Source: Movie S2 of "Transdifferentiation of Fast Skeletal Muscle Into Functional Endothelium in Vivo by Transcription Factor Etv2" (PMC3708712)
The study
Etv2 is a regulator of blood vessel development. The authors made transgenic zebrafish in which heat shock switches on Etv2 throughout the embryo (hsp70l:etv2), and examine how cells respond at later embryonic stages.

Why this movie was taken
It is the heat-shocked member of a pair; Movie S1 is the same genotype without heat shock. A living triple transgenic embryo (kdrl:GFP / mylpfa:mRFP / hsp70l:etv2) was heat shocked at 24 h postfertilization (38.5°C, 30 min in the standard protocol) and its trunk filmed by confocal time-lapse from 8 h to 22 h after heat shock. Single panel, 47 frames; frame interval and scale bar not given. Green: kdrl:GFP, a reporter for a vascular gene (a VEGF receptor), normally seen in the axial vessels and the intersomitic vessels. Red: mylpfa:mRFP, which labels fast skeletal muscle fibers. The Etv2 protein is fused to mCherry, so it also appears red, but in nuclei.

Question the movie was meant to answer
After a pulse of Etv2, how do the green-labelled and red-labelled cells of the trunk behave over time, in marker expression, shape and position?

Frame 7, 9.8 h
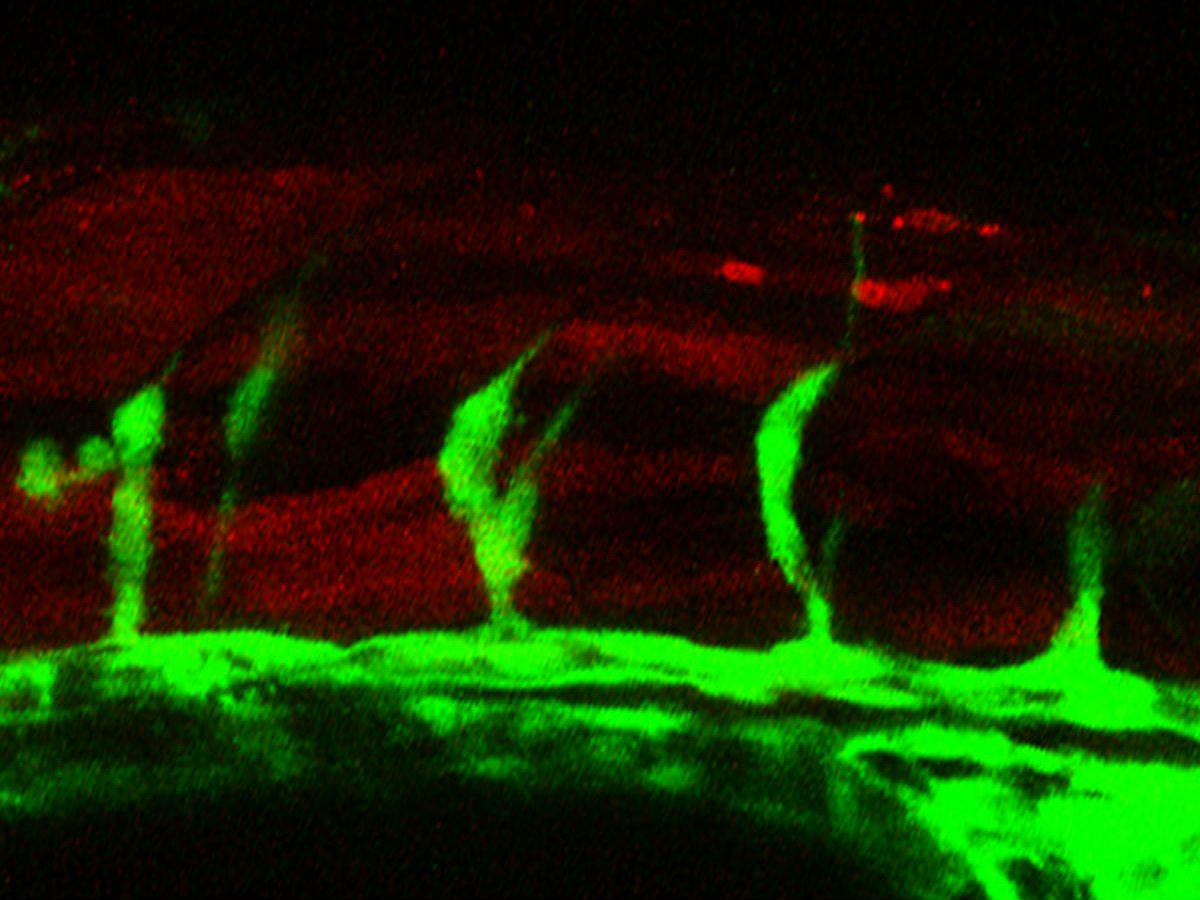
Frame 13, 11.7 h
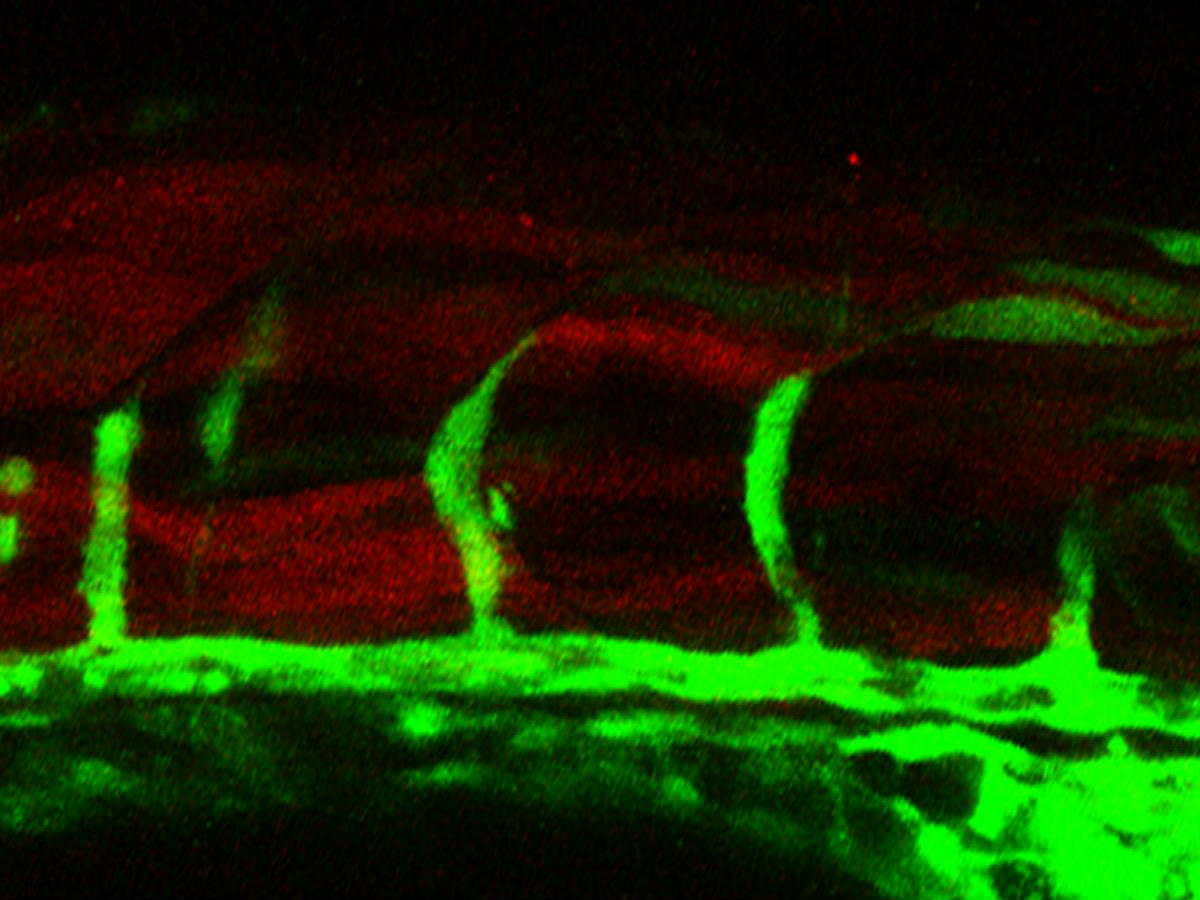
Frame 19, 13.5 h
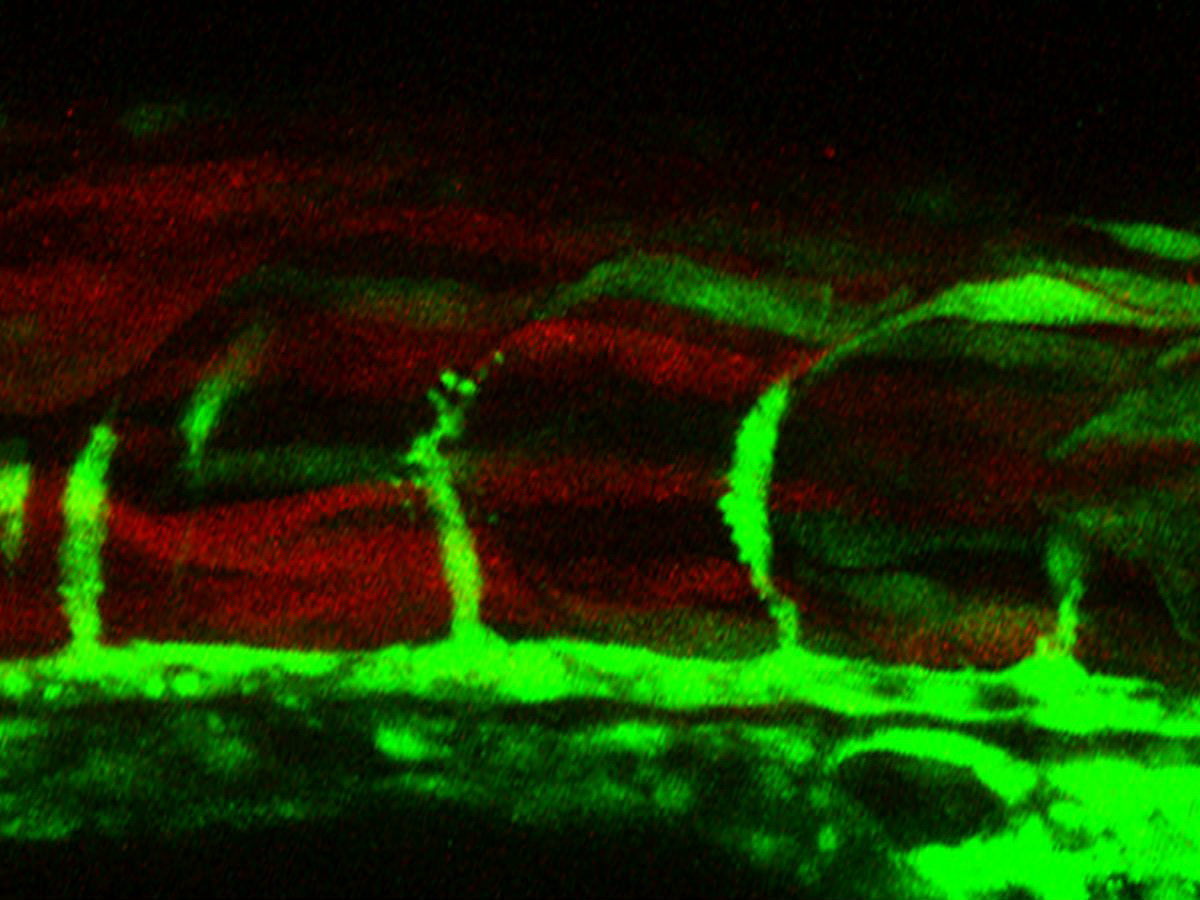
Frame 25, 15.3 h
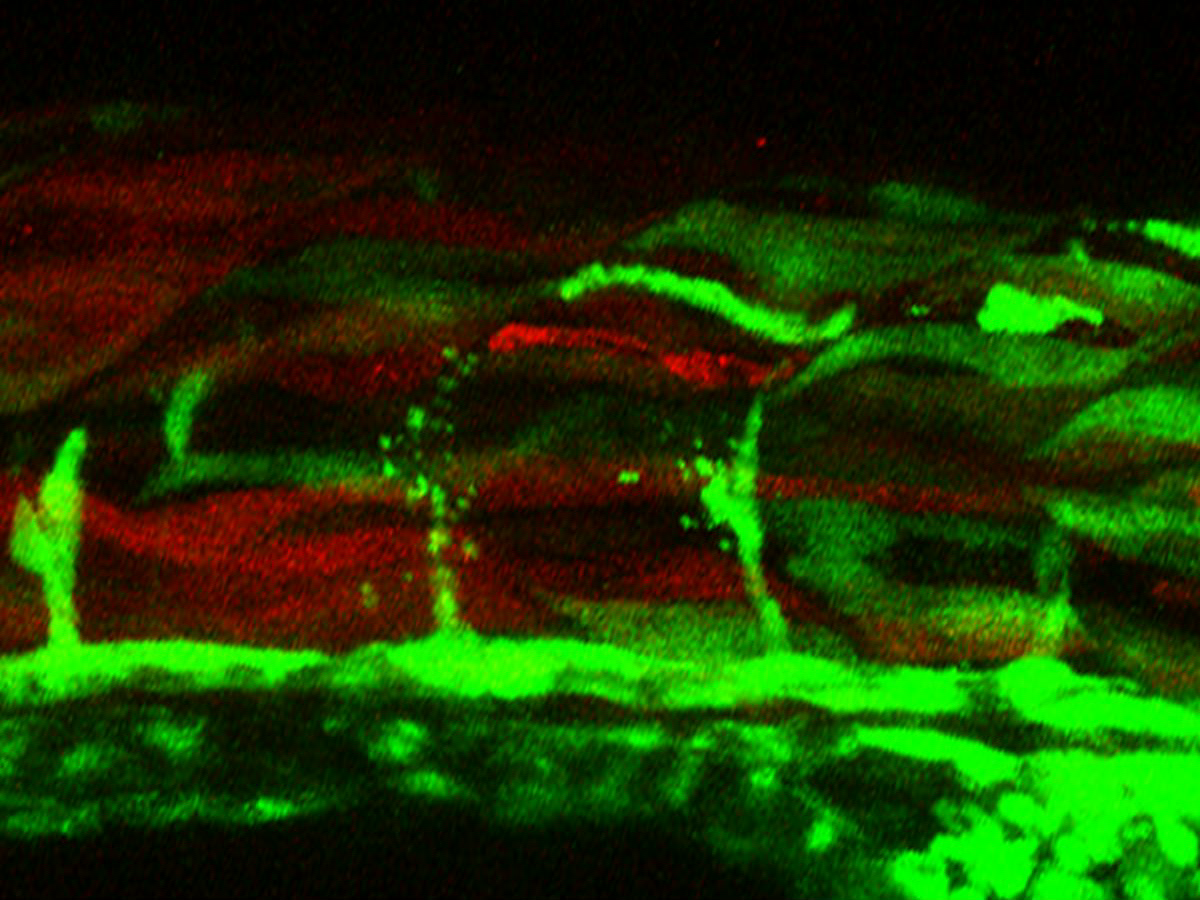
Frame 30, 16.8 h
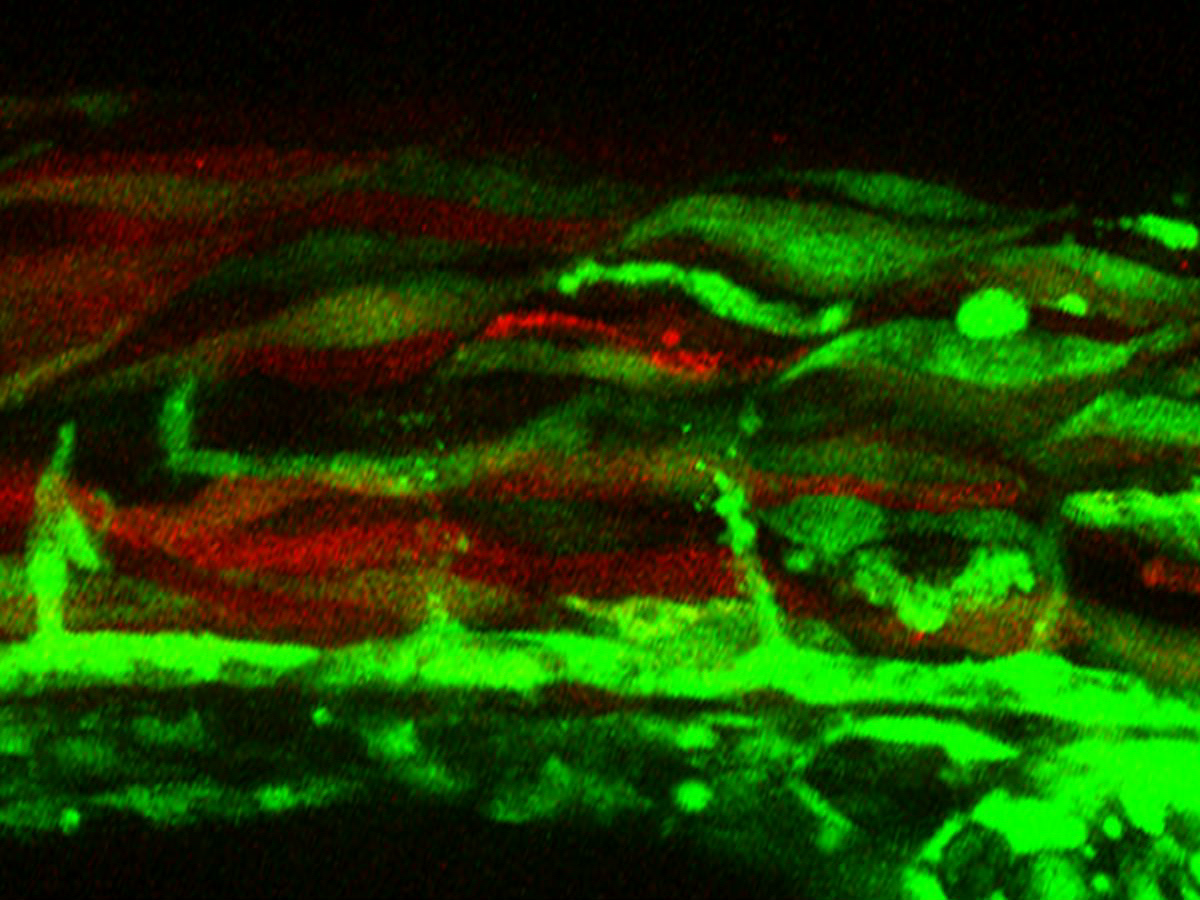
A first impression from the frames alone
Kdrl:GFP switches on in order along the body axis, not only at random between fibres. Seen: muscle kdrl:GFP appears at the fourth-vessel end by 9.8-10.7 h, becomes clear in dorsal fibres between the second and third vessels at about 12.3-13.5 h, and is prominent near the first vessel only at about 15-18 h. The late-responding end has the stronger mylpfa:mRFP through most of the movie. Known: zebrafish somites form from head to tail, so tailward fibres are younger. Inference: competence to respond to Etv2 may fall with fibre age, so the axial order would reflect muscle maturity. Uneven heat, Etv2 dose or a tilted optical plane could give the same order. The earlier notes read the staggering as cell by cell and did not separate out this trend.

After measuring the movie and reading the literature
Muscle turns on vessel gene from tail forward
In one filmed fish embryo, after a pulse of the blood-vessel regulator Etv2, trunk muscle switched on a vessel gene roughly in order from the tail side toward the head side, and the authors already report this wave for the same embryo.

Three tests needed for the causal claim could not be run: per-fibre onset in a z-stack, Etv2 dose at its 3 h peak, and the same wave filmed at other heat-shock ages. One that could be run came out against it: mRFP, the only maturity proxy, does not predict onset once position is held constant (partial rho 0.09).

What is seen, in 1 of 1 heat-shocked trunk movie, is a tail-to-head order of reporter onset. Right is taken as tailward from the yolk extension, caudal vessels and chevrons. In dorsal muscle, four of four regions crossed a low GFP threshold in order: 15.0, 12.0, 11.0 and 10.4 h, head to tail. Across 804 tiles the correlation with position was -0.50, stronger dorsally (-0.68) than below (-0.29), and the responding fraction rose from 0.58 to 0.94. Twelve position blocks gave -0.74. The unshocked control (1 of 1) shows no muscle-wide GFP or axial order.

The wave is loose. Position explains about 22% of onset variance; the two head-side quarters show no internal trend; two ventral regions are reversed, and two dorsal regions tie at a higher threshold. Scatter between fibres and an axial trend therefore coexist.

The best explanation is stage-dependent competence, with head-side muscle leaving the responsive window (about 65%). It rests mainly on the paper's experiments: later heat shock moves the responding zone tailward and reduces responding myotomes. Residual Etv2-mCherry nuclei show no tailward excess, but the brightest lie in an early-responding quarter and the peak was missed. Optical depth is not excluded; weaker red signal tailward makes simple signal loss an unlikely cause. The tail tip also fails to respond after a 24 hpf heat shock, so competence looks like a window with two edges, not a simple decline with age.

The finding is not new. The Figure 3C legend, for this same embryo, states that GFP 'progresses in an caudal to rostral wave', and the Discussion relates competence to the normal course of myogenesis. The nearest other paper opened, PMC7271194, concerns the reverse conversion, and the passages read report no such order. What remains is onset times per region and the untested idea that latency and competence share a cause. That is a small addition from one embryo.

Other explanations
1. Uneven Etv2 dose or clearance, including uneven heat; about 13%. Against: at 8 h residual nuclei number 9, 7, 7, 4 per quarter, means about 126, 113, 141, 115, so no tailward excess. For: the brightest and longest-lasting nuclei are in quarter 3, an early-responding quarter. Since the paper finds that maintained Etv2 blocks GFP, clearance could matter either way. The dose peak was not filmed; muscle nuclei were not separated from others.
2. Tilted optical plane or depth; about 10%. For: single panel, no z-stack, and Figure S8A shows GFP fibres at particular depths. Against: red muscle signal is weaker tailward, so simple signal loss would delay detection there, opposite to the result (inference); whole-embryo images also show a zonal response.
3. Graded Wnt; about 7%. For: Wnt is required and graded along somites. Against: Wnt activation did not restore anterior myotomes (text citing Figure S12; a check shows only the counts).
4. Random fibre timing alone; about 5%. Against: block-level order (rho -0.74, 12 blocks). For: 78% of tile onset variance is not axial.

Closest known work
PMC3708712 (source; opened): same embryo, same caudal-to-rostral wave, plus heat-shock age series and the myogenesis explanation; only the onset timing per region is added here. PMC7271194 (opened, passages only): the converse, Etv2-deficient vascular progenitors becoming muscle; the passages read report no axial onset order after an Etv2 pulse. PMC2690692 (search opening only): Wnt in fast-muscle growth, background to the Wnt rival.

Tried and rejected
Rejected as causes of the order: drift, frame splices, brightness steps, vertical position (rho -0.11 to 0.08), and threshold choice. Tested and came out against my reading: mRFP as a predictor of onset given position (0.09), and axial trend inside the head-side quarters (0.09, 0.00). Not excluded: early Etv2 dose, depth. Times assume even spacing from 8 to 22 h; Figure S9A places sprout break-up at +10 h, against about 12-13 h on this scale, so order is safer than absolute hours.

